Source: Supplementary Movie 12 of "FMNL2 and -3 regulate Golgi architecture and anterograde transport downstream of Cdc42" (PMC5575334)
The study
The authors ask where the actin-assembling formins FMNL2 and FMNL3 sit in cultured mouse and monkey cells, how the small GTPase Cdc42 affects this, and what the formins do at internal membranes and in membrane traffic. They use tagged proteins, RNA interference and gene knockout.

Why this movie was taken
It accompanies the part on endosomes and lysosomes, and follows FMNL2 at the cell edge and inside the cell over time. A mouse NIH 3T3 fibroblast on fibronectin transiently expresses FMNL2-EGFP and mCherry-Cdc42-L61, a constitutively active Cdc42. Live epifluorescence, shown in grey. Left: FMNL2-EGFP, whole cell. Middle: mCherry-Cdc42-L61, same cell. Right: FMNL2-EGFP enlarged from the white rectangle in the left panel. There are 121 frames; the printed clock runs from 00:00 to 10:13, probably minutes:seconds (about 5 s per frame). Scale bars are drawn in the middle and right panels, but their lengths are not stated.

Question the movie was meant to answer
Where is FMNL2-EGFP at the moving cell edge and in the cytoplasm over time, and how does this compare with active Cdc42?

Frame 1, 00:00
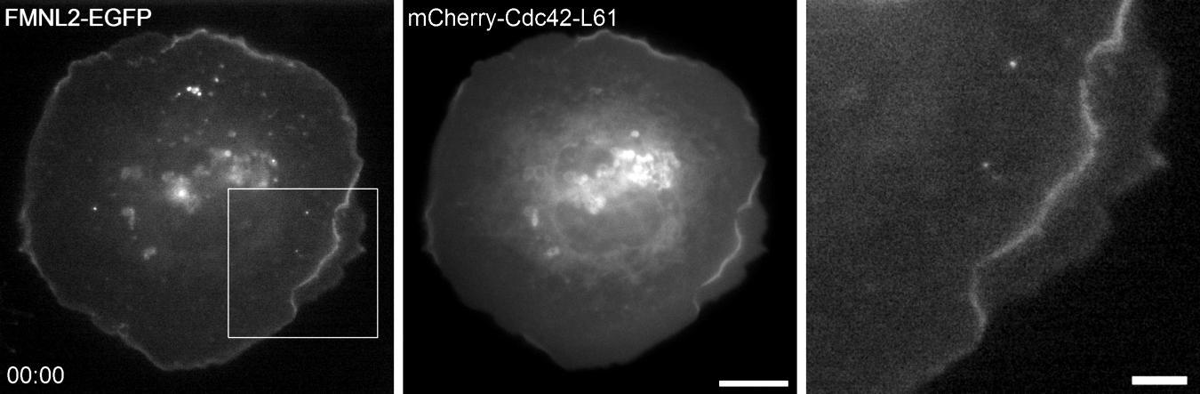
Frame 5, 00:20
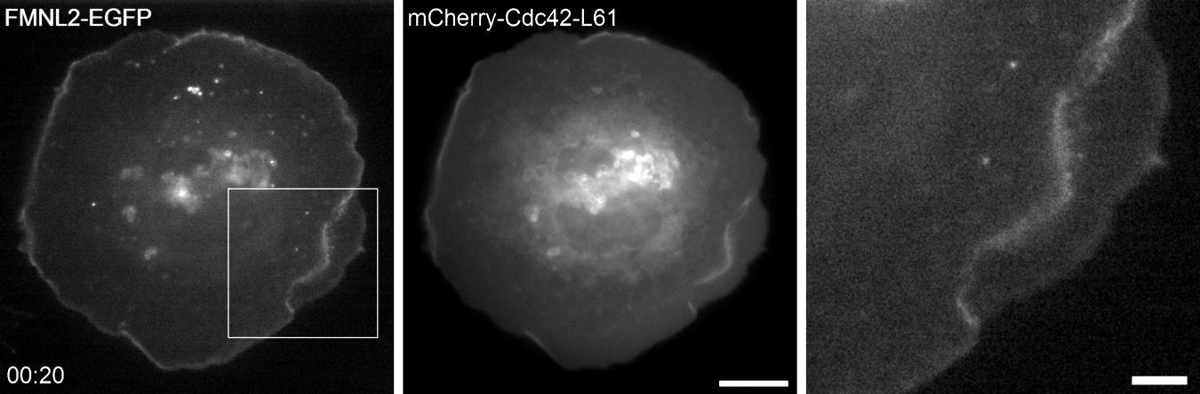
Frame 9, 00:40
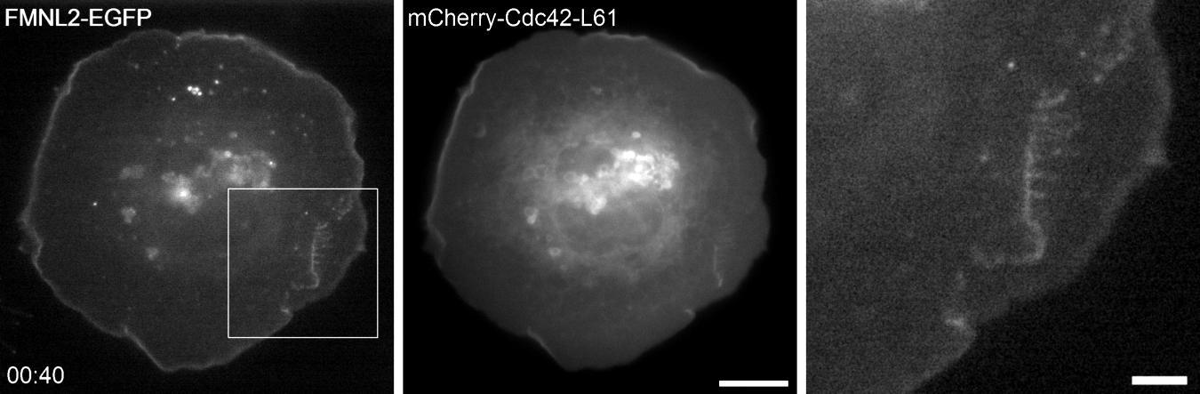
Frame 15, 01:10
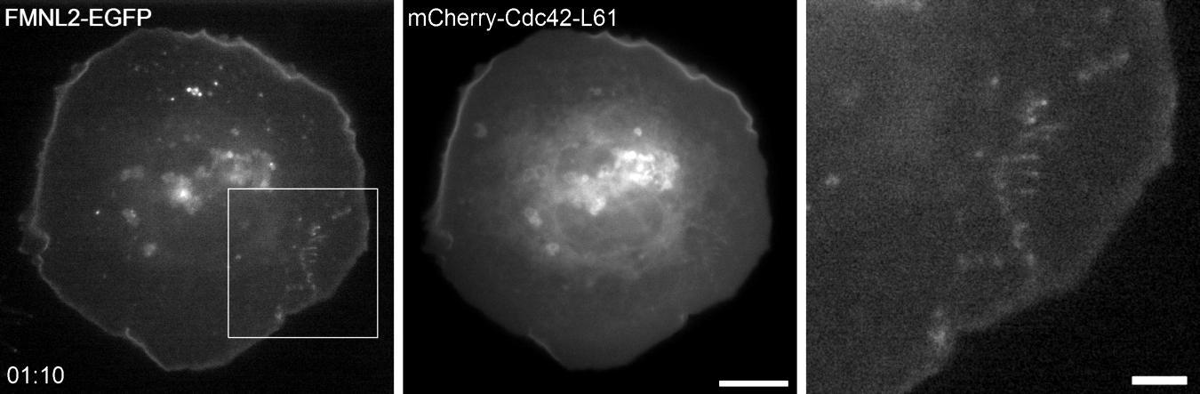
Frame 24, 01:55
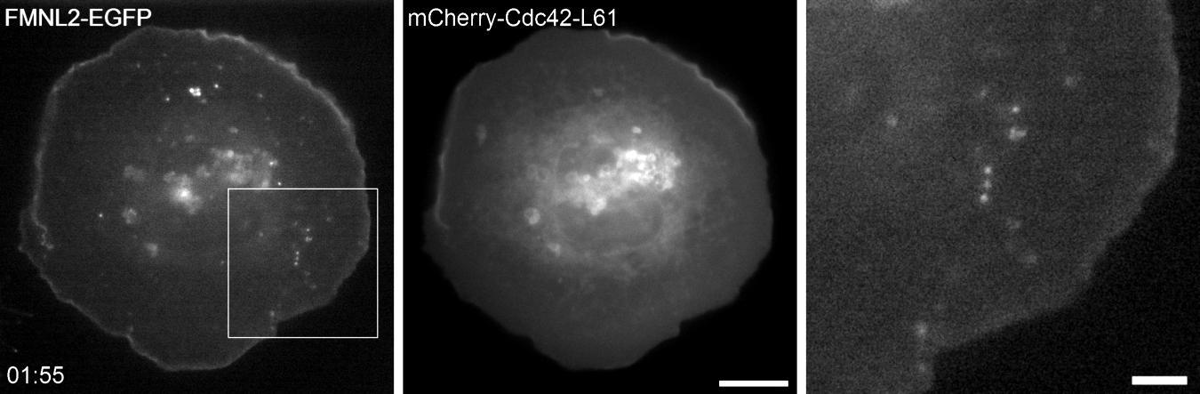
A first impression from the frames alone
FMNL2 outlasts GTP-locked Cdc42 on collapsing ruffle membrane. Seen: the two proteins start on the same line, but Cdc42-L61 fades to a trace while FMNL2 stays on the line, rungs and puncta. The notes estimate that Cdc42 contrast falls from about three quarters to a seventh of the FMNL2 contrast. Later ruffles show similar fading, with exceptions (a Cdc42 spot on one remnant at about 09:48). Established from other work: Cdc42-GTP relieves FMNL2 autoinhibition and FMNL2 is myristoylated. Inference: once recruited, FMNL2 may be held by its lipid, by actin or by another GTPase, so Cdc42 could be needed for loading but not for retention. GTP hydrolysis is an unlikely reason for the loss because L61 is impaired in it; extraction, diffusion or dilution must be considered.

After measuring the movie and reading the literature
Formin stays on collapsing ruffles; Cdc42 signal fades
In one fibroblast, three measured ruffles folded back and their bright line of active Cdc42 faded more than that of the actin-building formin FMNL2, which stayed as rungs and dots; the cause is untested, but FMNL2 already lines flat edges without a Cdc42 line, and the authors' legend states much of the contrast.

A ruffle is a membrane sheet that lifts from the cell edge and folds back. First, what is missing: this movie has no neutral membrane marker, mutant or FRAP, so no cause of the fading is tested. My one optical test, whether Cdc42 lost from the line reappears next to it, was inconclusive.

Seen: in 3 of 3 measured ruffles of one cell, the Cdc42 line fades more than FMNL2 as the ruffle collapses. In the first, Cdc42 excess falls from 31 to 6 grey levels in 65 s and FMNL2 from 46 to 31; FMNL2 becomes rungs and dots. Integrated over the line, FMNL2 also loses 46% by frame 11, against 80% for Cdc42. The left ruffle shows a weaker change. Bleaching of about 4% and misalignment cannot explain this.

The step to 'needed for loading, not for retention' is not shown. On near-stationary edge, 64% of 5,391 samples have FMNL2 without a Cdc42 excess; Cdc42 without FMNL2 occurs in 0 of 11,367 samples (one cell, neighbouring samples not independent). FMNL2 is there before a Cdc42 line appears, and the two rise together within the 5 s resolution. The first collapse follows nearly the same FMNL2-Cdc42 line as the rim. The simplest reading, inferred, is that FMNL2 marks tips while Cdc42-L61 coats membrane generally and looks line-like when membrane is stacked or upright.

Measurements against this reading: the upper-right ruffle ends up to 23 grey levels above that relation and the late first-ruffle dots about 10 above. So distribution alone fits the left ruffle and most of the first, not the late remnants, which need FMNL2 clustering or sorting away from Cdc42. The apron did not visibly gain Cdc42. Fast-protruding edge also carries some Cdc42. I put the reading at 0.6.

The source paper had seen the contrast. Its legend says FMNL2, 'at variance to mCherry-Cdc42', is on ruffling membrane and becomes spots on folding back; the text reads them as endocytosed membrane and says Cdc42 activates FMNL2 without positioning it at the tip. Fig. S13 shows non-myristoylated FMNL2 at the edge without a clear Cdc42 rim, so the lipid is not required for tip targeting; retention on collapsing ruffles is untested. Movie 4 shows beading of FMNL2 lines but has no Cdc42 channel. PMC10046779 reports persistence on filopodium tips. What is new is a time course, and a correction: Cdc42 is on the ruffle before it collapses.

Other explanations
1) Cdc42 needed for loading, not for retention (reader's view). For: FMNL2 persists with little Cdc42; late remnants exceed the rim relation; the source paper says Cdc42 activates but does not position FMNL2 at the tip. Against: no Cdc42-first order; diffuse Cdc42-L61 and endogenous Cdc42 remain, so loss of binding is not shown. Untested: Cdc42-binding mutant, FRAP. 0.18. 
2) Selective sorting or uptake: FMNL2-rich membrane is internalised while Cdc42-L61 diffuses out or is extracted. For: puncta last minutes; Cdc42 on them is near background; no apron brightening. Against: no endosome marker; weak Cdc42 residue. May act together with the best explanation. 0.18. 
3) Bleaching, misalignment, haze or channel lag: bleaching 4% against 80% line loss, offset <0.4 px, background subtracted. 0.04. 
4) GTP hydrolysis: unlikely, L61 is impaired (established knowledge).

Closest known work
Nearest: PMC5575334 (source, opened), same movie; states the FMNL2-Cdc42 difference, the spots and Cdc42-independent tip positioning. What is left as new: the measured time course of fading, and its comparison with flat edge. 
PMC10046779 (opened in passages): FMNL2 remains on growing filopodium tips, dependent on myristoylation; similar persistence, but filopodia and no Cdc42 imaging in the passages read. 
PMC4432619 (opened in passages): active Cdc42 directs N-terminally tagged FMNL2 to the periphery; no collapse dynamics there. 
PMC5868805 (opened in passages): FMNL2 at cell contacts depends on Rac1, not Cdc42. 
PMC11378572 (opened in passages): FMNL1 and active-Cdc42 waves, timing set by GTPase binding. 
PMC5364437 (search result only): FMNL2/3 at the lamellipodium tip.

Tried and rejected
Bleaching, offset, haze, flash frame and FMNL2-only masking do not explain the fading. A Cdc42-first order was sought and not found: correlation 0.771 at lag 0, 0.760 and 0.711 at one frame either side; an order under 5 s is untested. Redistribution of lost Cdc42 into nearby membrane: inconclusive. First rim analysis contaminated by text label and crop edge; repeated with those angles excluded. Edge speed is only weakly linked to the Cdc42 line (rho -0.24), and fast-protruding rim has some Cdc42 (median 7.8), so I do not claim Cdc42 is always low on protruding edges. The right-hand sector hints at more FMNL2 for equal Cdc42 on collapse than on rise, which favours the reader; soft frames lie between, so it is not decisive.

